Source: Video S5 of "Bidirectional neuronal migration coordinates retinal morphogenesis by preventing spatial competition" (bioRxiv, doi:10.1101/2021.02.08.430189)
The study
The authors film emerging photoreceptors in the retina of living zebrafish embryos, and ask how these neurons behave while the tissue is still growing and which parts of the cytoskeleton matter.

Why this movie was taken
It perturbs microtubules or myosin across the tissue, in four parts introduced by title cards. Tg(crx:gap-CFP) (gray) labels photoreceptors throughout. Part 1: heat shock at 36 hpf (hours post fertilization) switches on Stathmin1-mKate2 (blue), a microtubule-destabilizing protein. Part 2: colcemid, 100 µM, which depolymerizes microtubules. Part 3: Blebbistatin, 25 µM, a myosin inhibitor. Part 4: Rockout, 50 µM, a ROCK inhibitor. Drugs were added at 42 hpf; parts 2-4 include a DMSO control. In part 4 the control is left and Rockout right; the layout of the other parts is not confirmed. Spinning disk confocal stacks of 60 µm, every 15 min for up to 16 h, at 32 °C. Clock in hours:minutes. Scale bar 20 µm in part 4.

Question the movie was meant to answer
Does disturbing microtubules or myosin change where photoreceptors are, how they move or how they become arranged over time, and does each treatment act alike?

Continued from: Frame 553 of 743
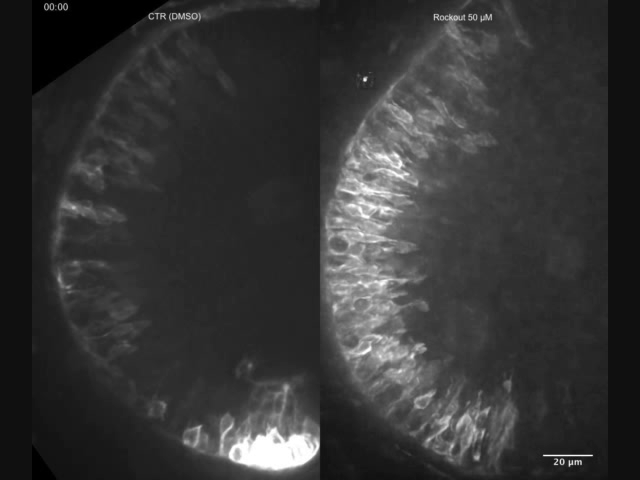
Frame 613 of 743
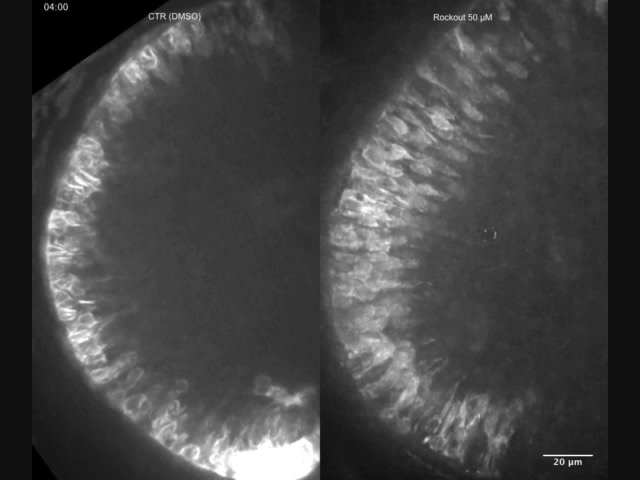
Control photoreceptors return to the apical surface early in this interval, while Rockout-treated ones do not. Control cells reach about 28 µm inward at 00:00, but most deep profiles are gone by about 01:15, when the band measures about 18 µm; only the lower retina still holds cells a little over 20 µm deep. By 02:00 mostly short, rounded bodies lie close to the surface. From then to 04:00 the band hardly gets thinner but fills and brightens, with many upright cells. This second phase probably comes from new crx-positive cells and stronger crx expression, so not every apical body need have returned, and a focal shift may add to the early change.

The Rockout band stays about 35–40 µm deep. Its cells remain radially aligned, and plumper, club-shaped bodies persist at staggered depths, so differentiation may continue without the return. Matching blebbistatin's effect with a different target makes ROCK-dependent myosin activation the likely driver and contrasts with colcemid. Delayed development or an indirect effect of progenitors remains possible.

Above the control's ventral patch, a deep CFP strand spreads sideways, probably bipolar neurites, supporting that patch's greater age.

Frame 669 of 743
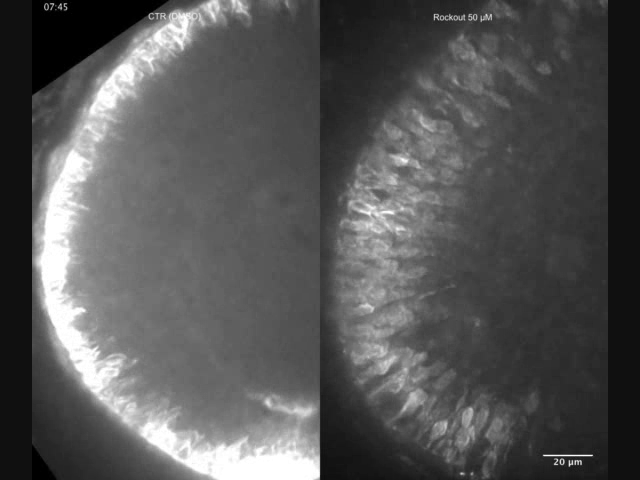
Control photoreceptors complete their return and consolidate, whereas Rockout-treated ones remain displaced. By 06:15 control cells form a nearly continuous layer about 15 µm deep. Slender profiles still reaching inward at 04:30 have mostly gone, leaving short basal tips, though lower cells still extend about 25 µm. Rising CFP probably reflects maturing crx expression, but saturation now hides shapes.

With Rockout, bodies still occupy about 35–45 µm, radially aligned and often club-shaped or oval. Almost eight hours without compaction makes a brief lag unlikely and suggests that reduced ROCK signalling leaves myosin too weak to pull or push them apically. One thin process reaches nearly 50 µm inward at 07:45, so protrusion or stretching persists. CFP does not brighten as in the control, which weakens my suggestion that differentiation continues normally; delay may contribute.

Near the control's ventral patch, a round cell disappears between 04:30 and 05:15, while the deep strand sharpens into a narrow arc, consistent with bipolar neurites.

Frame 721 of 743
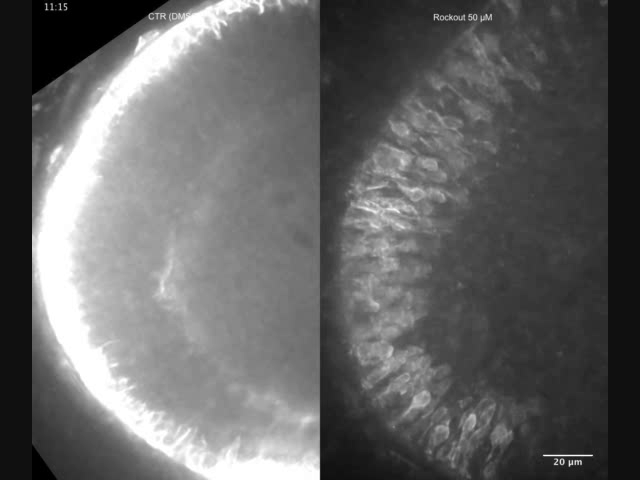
The control retina now extends its inner wiring behind a settled photoreceptor layer, while Rockout-treated photoreceptors remain displaced more than 11 hours into the recording. Control bodies stay in a band about 15–20 µm deep; its apparent thickening is hard to separate from saturated CFP. The deep strand beside the ventral patch begins to lengthen into a faint arc by 08:15–08:45, reaches mid-retina over the next two hours, and by 11:15 shows a sharp stretch there, roughly 50 µm from the apical surface. This probably marks bipolar neurites maturing outward from the ventral patch.

With Rockout, bodies still fill about 35–45 µm. More rounded or club-shaped ones resolve, some on thin apical stalks, so attachment and polarity outlast the failed return. This fits too little ROCK-dependent myosin force to bring them back. The long inward process is gone by 08:15; if it retracted rather than left focus, thin processes can shorten without the body moving apically. No inner arc forms and CFP stays dim, so a broader developmental delay still cannot be excluded.

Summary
Newborn photoreceptors in the growing zebrafish retina move their cell bodies basally while staying attached apically, then return and pack into an apical layer. The detour probably leaves room for progenitor divisions at that surface. In part 1, some control bodies lay about 30 µm inward by 01:00 and many more at staggered depths by 04:15, then the cells settled into a compact band by 14:30. The heat-shocked retina at first showed only a CFP lattice that is probably pigment epithelium. Stathmin1-mKate2 was detectable from about 01:15, photoreceptors resolved only from about 05:00, and most stayed apical, irregular at first and later a fuller but uneven band. In part 2, colcemid-treated bodies started 25–40 µm deep, yet many were apical by 04:00, as round, loose clusters, while the control formed a polarised layer by 06:00–07:15. In part 3, much of the control compacted to about 15 µm by 04:45, but the blebbistatin band stayed 30–35 µm deep. In part 4, the control band shrank from about 28 to 18 µm by 01:15 and then filled into a continuous layer by 06:15, whereas Rockout-treated bodies still filled 35–45 µm at 11:15. Stable microtubules therefore probably support basal displacement or holding, and ROCK-activated myosin the return.

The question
The movie answers partly: both kinds of disturbance change photoreceptor position and arrangement, but not alike. Microtubule loss favours apical, rounded, poorly ordered bodies (Stathmin, frames 85–249; colcemid, frames 283–403). Inhibiting myosin or ROCK leaves elongated, apically attached bodies displaced while controls compact (blebbistatin, frames 437–511; Rockout, frames 553–721). The failed return is clearest in part 4, the longest drug comparison. Blocked basal migration is less clear: the Stathmin retina had no recognisable photoreceptors for about its first five hours and was probably younger than its control, which received no heat shock, and some Stathmin cells reached inward. Unequal starting depths, focal drift and tissue-wide treatment prevent tracing individual paths or proving that the force lies within photoreceptors.

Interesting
1. Colcemid-treated cells seemed to start moving apically earlier than controls, between 01:00 and 02:00 rather than after about 03:00, though from deeper starts and without finishing sooner (frames 283–373). Microtubule loss may remove basal holding or activate myosin through GEF-H1. Confidence is moderate to low, since arrested mitoses or a focal shift could mimic early arrivals. Combining colcemid with Rockout, and tracking mosaic photoreceptors with a mitotic marker, would test this.

2. In the Stathmin retina, round CFP-positive cells kept appearing about 25–40 µm from the apical surface, each sharp for one or a few time points, and once as an adjacent pair at 10:45 (frames 99–185). They may be divisions displaced from a crowded surface, crx-positive bipolar precursors or, for the pair, a dying cell. Confidence is moderate that they recur, low for their identity. A chromatin label and a bipolar marker, with heat-shocked controls, would separate these.

3. Deep CFP arcs formed in several controls, but no comparable continuous arc was seen under Stathmin or Rockout (frames 249 and 721). They may mark crx-positive bipolar neurites, and their absence could mean failed outgrowth, a younger stage or general delay. Confidence is moderate for the difference, low for the cause. A bipolar marker, stage-matched heat-shocked controls and drug washout would help.

